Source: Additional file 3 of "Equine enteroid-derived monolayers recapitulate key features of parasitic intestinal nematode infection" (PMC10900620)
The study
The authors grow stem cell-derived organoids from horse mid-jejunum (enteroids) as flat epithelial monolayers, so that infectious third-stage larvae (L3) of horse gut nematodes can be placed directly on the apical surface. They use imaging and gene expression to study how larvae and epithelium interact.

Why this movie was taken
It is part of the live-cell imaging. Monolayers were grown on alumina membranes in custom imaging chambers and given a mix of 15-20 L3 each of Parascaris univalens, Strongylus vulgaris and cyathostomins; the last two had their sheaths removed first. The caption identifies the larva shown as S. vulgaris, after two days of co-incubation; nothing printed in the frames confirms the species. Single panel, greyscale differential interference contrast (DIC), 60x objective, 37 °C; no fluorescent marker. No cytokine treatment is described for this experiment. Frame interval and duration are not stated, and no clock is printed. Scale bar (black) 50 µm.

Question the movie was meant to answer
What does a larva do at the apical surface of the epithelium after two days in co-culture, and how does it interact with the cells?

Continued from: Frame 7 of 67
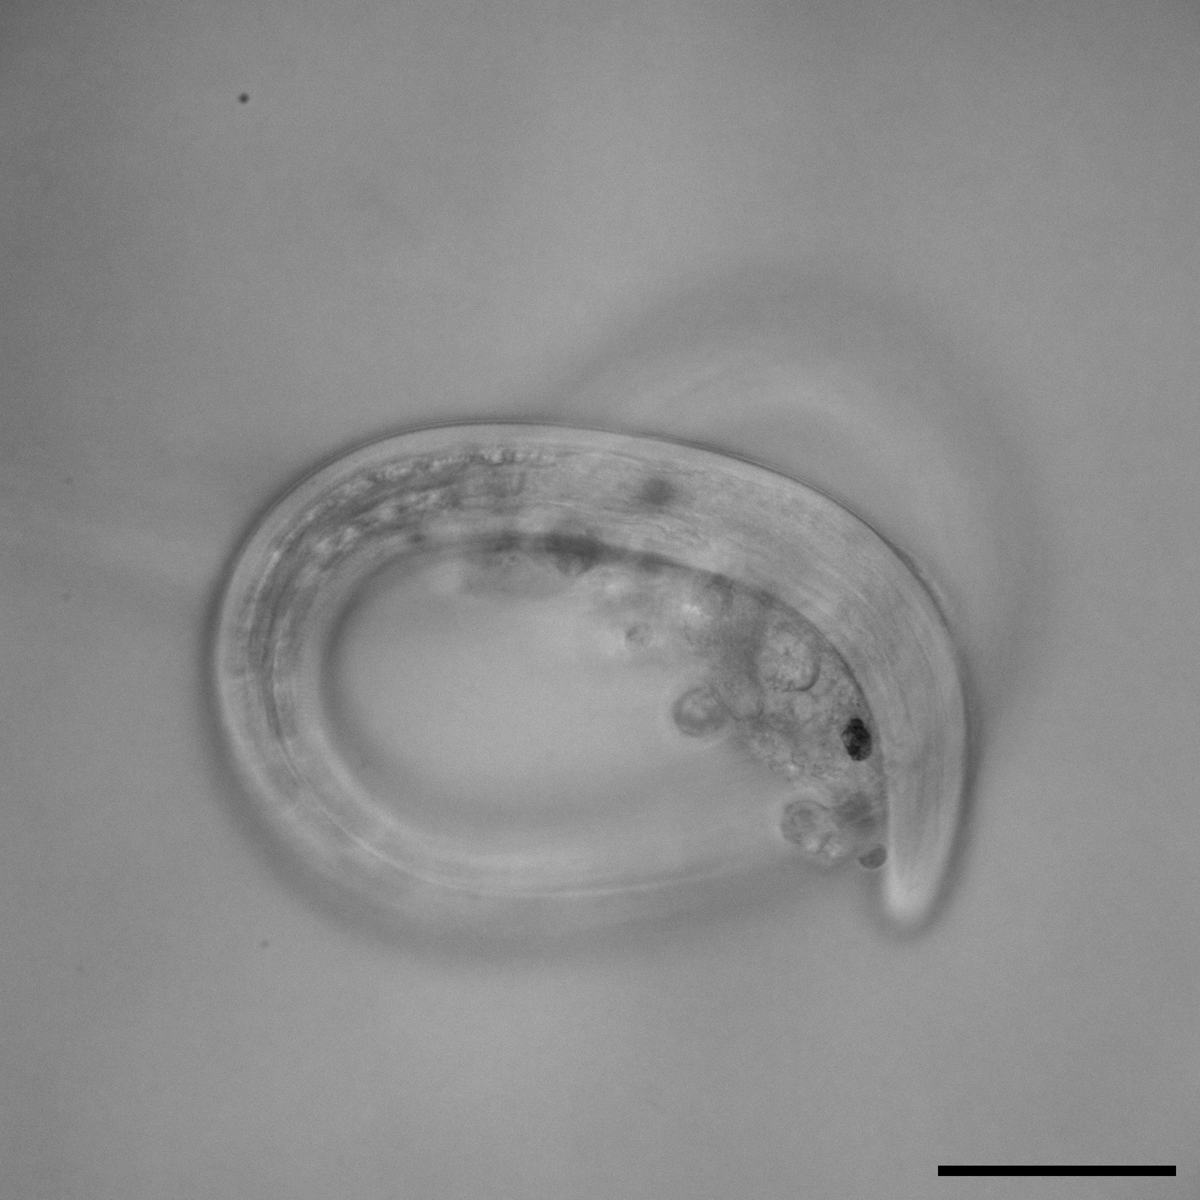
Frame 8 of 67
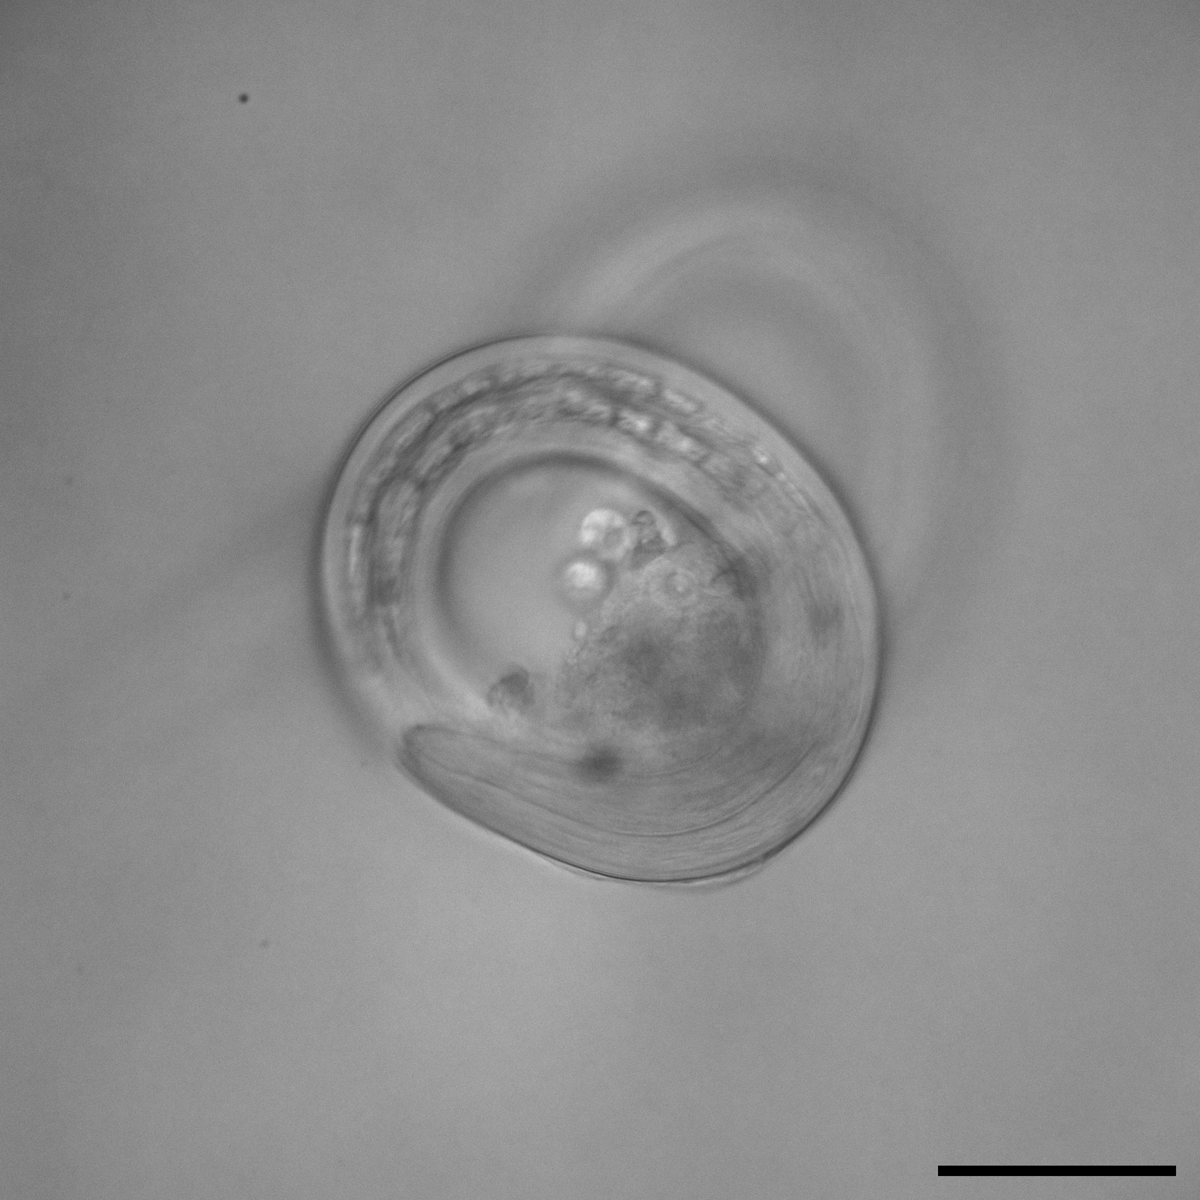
The larva has curled its probable head end back against its own mid-body, closing the broad oval into a nearly round ring. Its longitudinal muscles probably now contract together along the inner side of both head and mid-body, extending the forward flexion seen before. The blunt tip is in focus, apparently touching or overlapping the opposite limb, so at this moment it is not visibly probing the epithelium. Fine lines follow the curve back from the tip, while the intestinal cells begin only around the far side of the ring. This supports the head reading, though the lines could be pharynx, muscle or cuticle ridges.

The granular mass has changed from a strip into a compact clump within the bend, probably gathered by the closing body. A blurred dark spot again lies about 40 µm behind the tip, so if it is the same body, it has stayed attached through the sweep. Neighbouring round cells keep smooth outlines, giving no visible evidence of crushing or feeding.

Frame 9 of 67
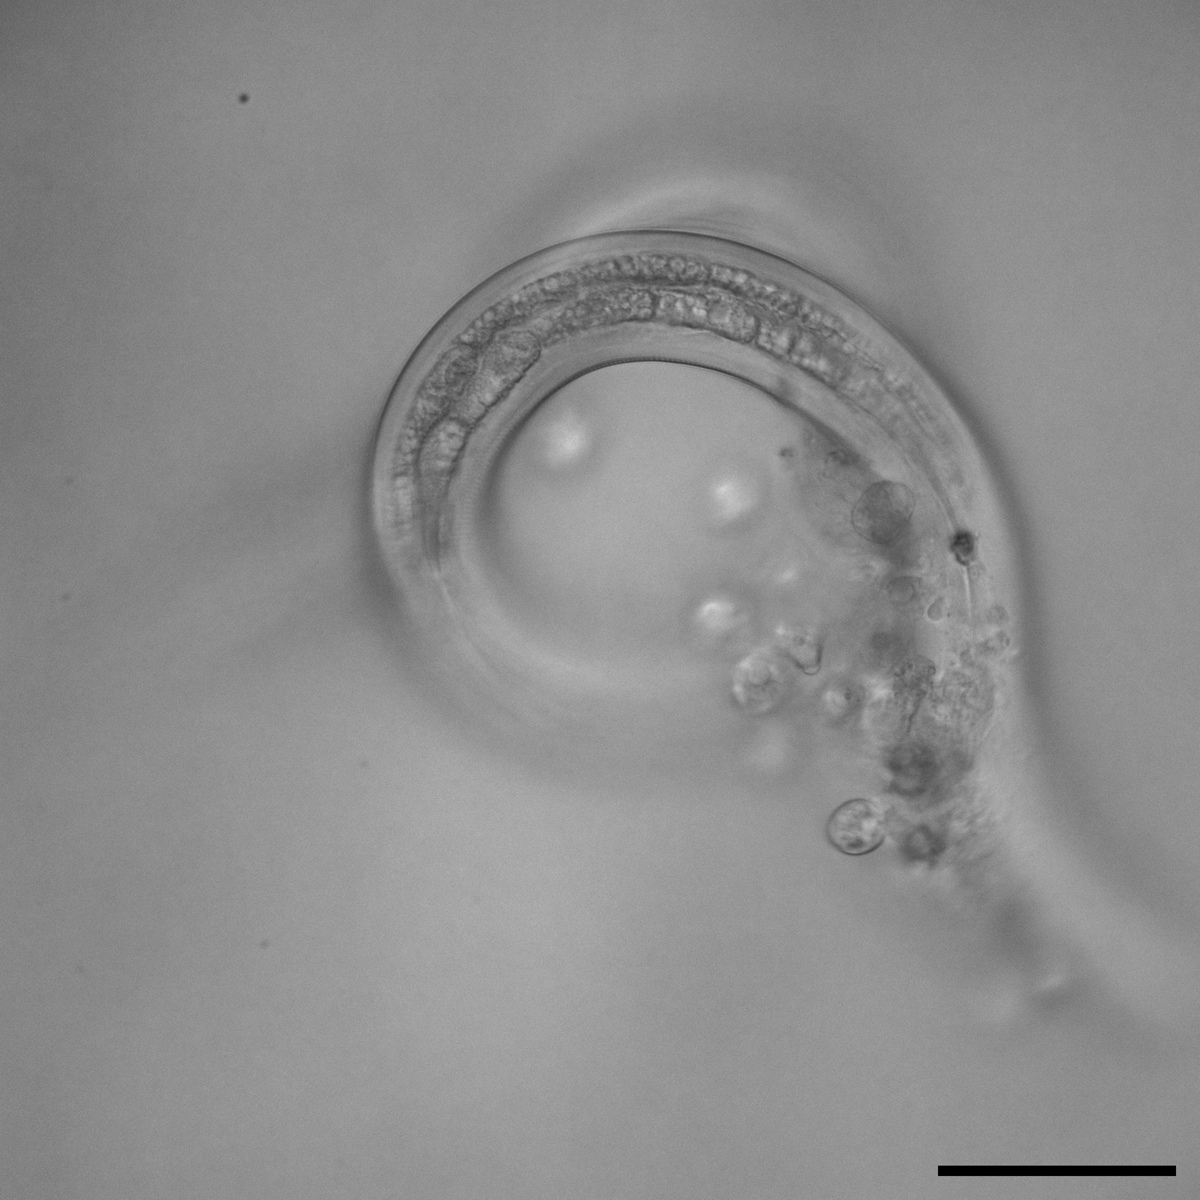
The larva has uncoiled its front half, opening the ring into an arch. The head limb probably swung away from the mid-body, now running blurred out of the field, as its inner longitudinal muscles relaxed while the mid-body stayed contracted. The tip is not visible, so probing cannot be judged. The intestinal cells are sharply in focus, packed with granules in two intact rows with a line between them that is probably the lumen. The cuticle's fine rings line the concave edge.

Uncoiling pulls the gathered clump back into a trail about 120 µm long on the limb's inner side. It contains rounded cells 10-13 µm wide, some with smooth outlines and mottled interiors, plus irregular fragments. Several bright, blurred cells now lie apart within the arch, so the mass probably holds some cells only loosely. These look like shed cells and debris bound by mucus. The sharp dark body now on the limb is probably the spot noted beside the oval cell, not the dark body near the tip, because it still lies about 19 µm from that cell. This pair is therefore firmly held, whereas the body near the tip cannot be judged with the front out of focus. Feeding is not visible.

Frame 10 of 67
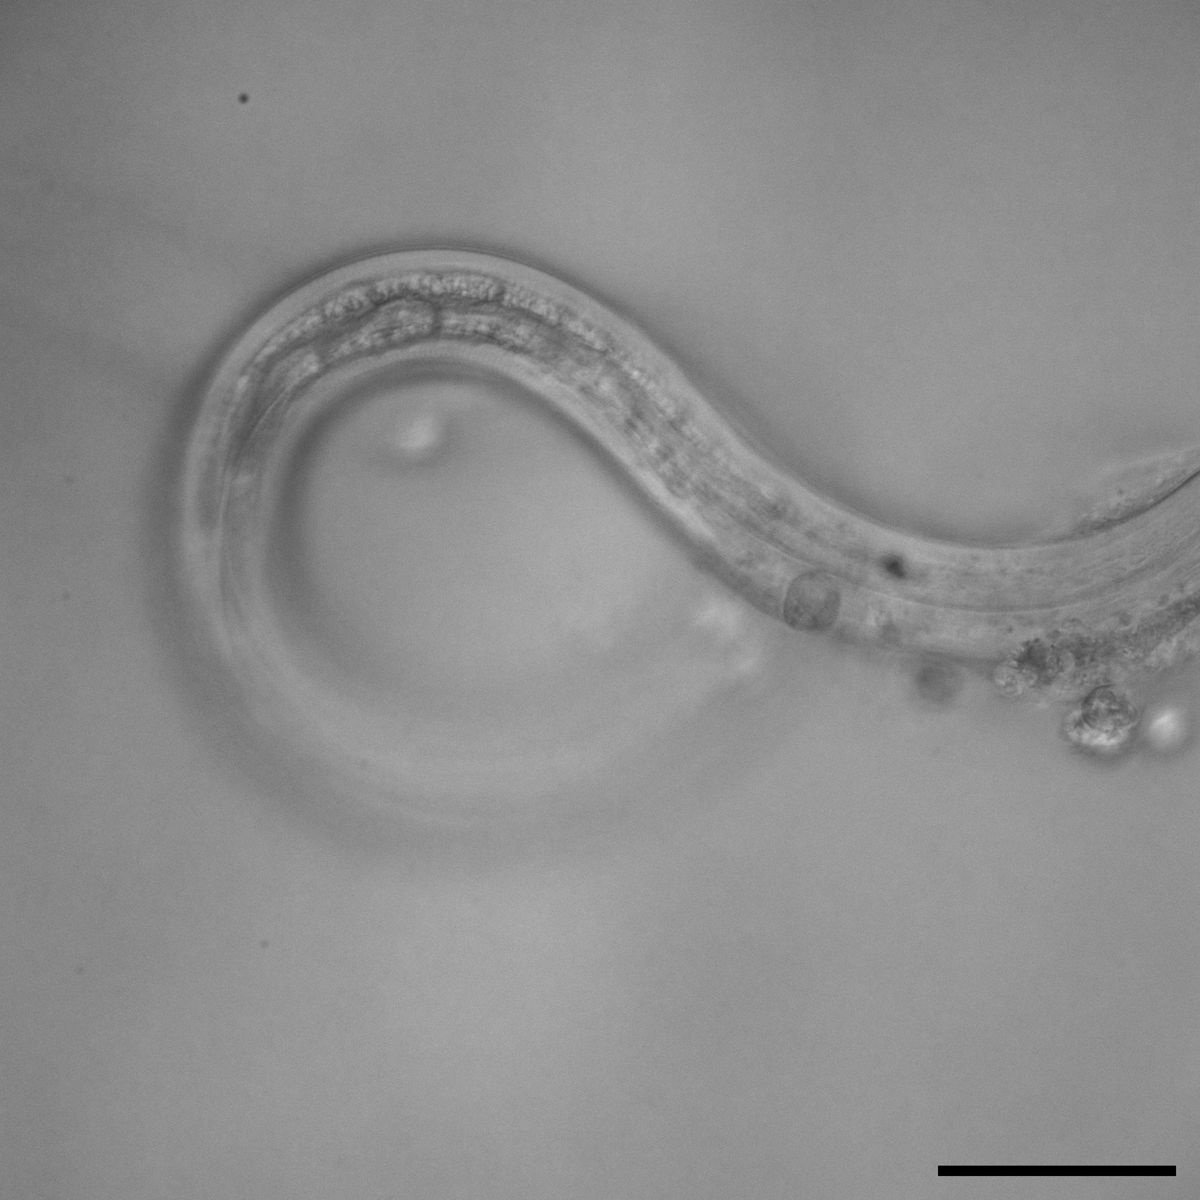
The larva has reversed its bend along part of its length, turning the arch into an S. The longitudinal muscles on one side probably stay shortened at the mid-body arch, while those on the opposite side now shorten toward the material-bearing limb. This opposing pattern is how nematodes crawl or swim, whereas earlier coils bent mostly one way. The arch has moved about 45 µm away from that limb, but a limb swing, a travelling bend or true advance could each do this.

The granular mass remains on the same flank although that flank is now convex, so adhesion explains it better than gathering in a concave bend. A dark body and a round granular body also move and turn with the larva, keeping about 18 µm apart, which supports attachment of these two. The loose cells have mostly dispersed or left focus. The tip is out of view, so probing and feeding cannot be judged.

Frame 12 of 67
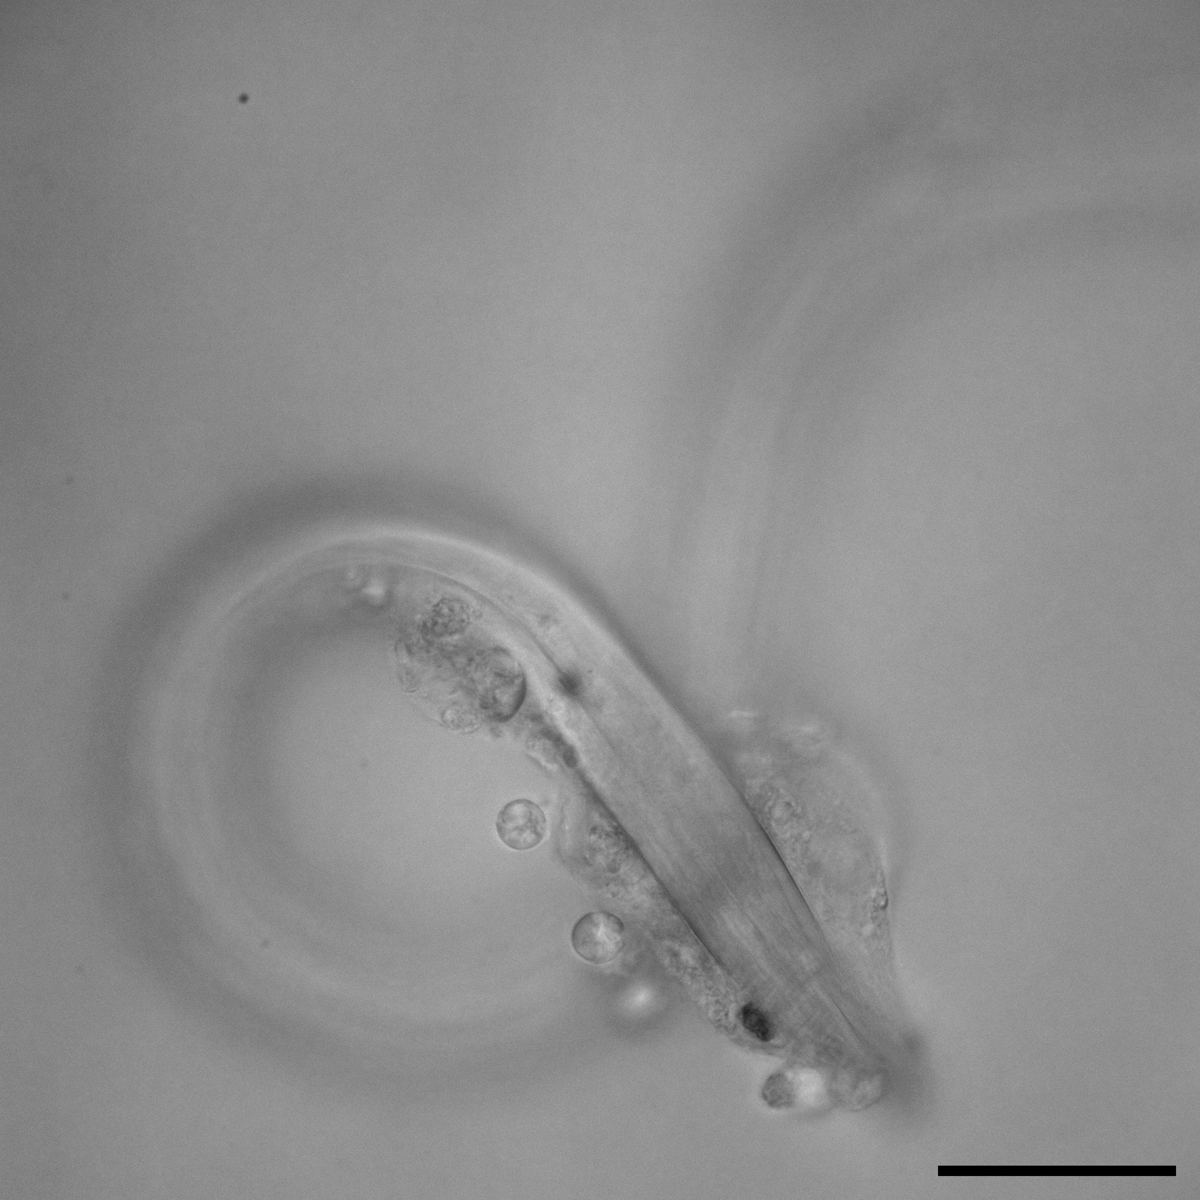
The larva breaks its S and bends one way again. Its material-bearing limb first swings round to oppose the arch, probably because the outer muscles relax there, then shifts about 40 µm sideways almost rigidly while the arch stays curved. This weakens a crawling reading: the opposite bend did not persist along this stretch, so a body swing or roll fits better. Fine lengthwise lines replace the intestinal cells because focus now lies nearer the surface; they may be muscle or cuticle ridges.

The granular material moves with the limb. Two dark bodies stay about 80 µm apart, and neighbouring rounded cells follow closely, so most are tethered, probably by mucus; this corrects my view that the loose cells had mostly dispersed. A thin, granular veil now balloons from the opposite flank, so the material probably forms a partial collar rather than a one-sided strip. It may be mucus with debris, an epithelial fragment or, less likely, sheath remnant. The 10-11 µm cells keep distinct outlines. The tip is not resolved, so probing and feeding remain undemonstrated.

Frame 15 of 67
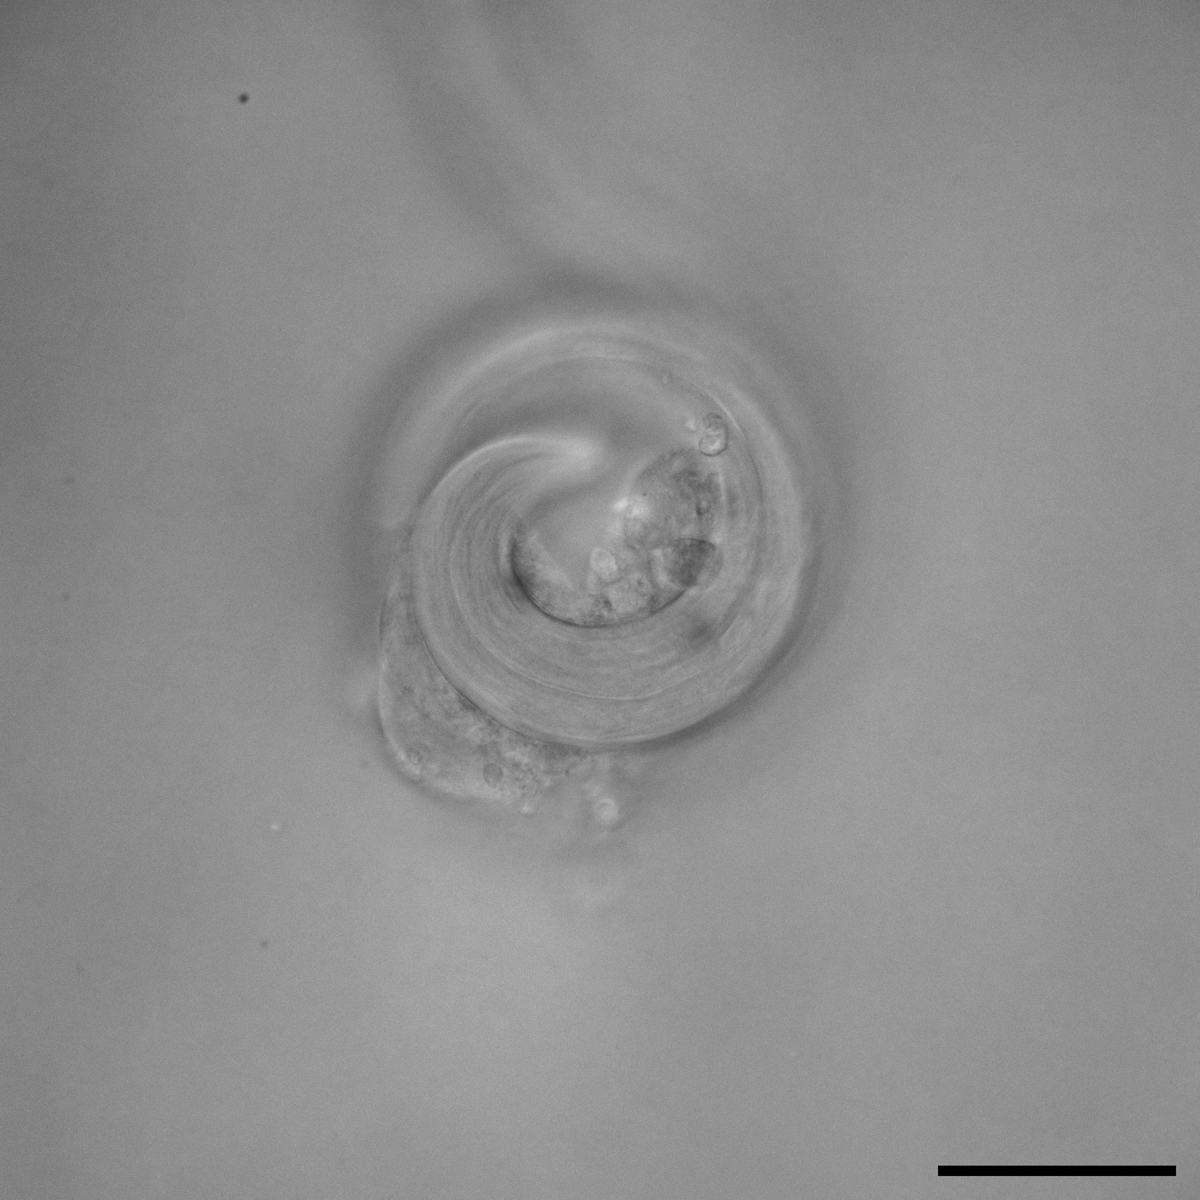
The larva rolls itself back into a compact spiral. The free limb first bends near its end, then along its whole length, until the tip has swung round inside a coil about 95 µm across. This front-to-back sequence suggests that the inner longitudinal muscles contracted progressively from the tip, opposite to the relaxation seen earlier. Fine lines follow the bend without visible kinking, so body pressure probably supports the flexible wall. The end appears tapered but is out of focus, so my head label is less secure.

The granular mass gathers again inside the coil, about 10-15 µm from the tip, while the veil stays on the outer flank as that limb turns. This supports a collar attached to the body. The veil has a smooth edge and holds cell-like bodies, so mucus with shed cells or an epithelial fragment now fits better than sheath remnant. The two smooth round cells are no longer resolved, perhaps lost or out of focus. Penetration and feeding are not visible.

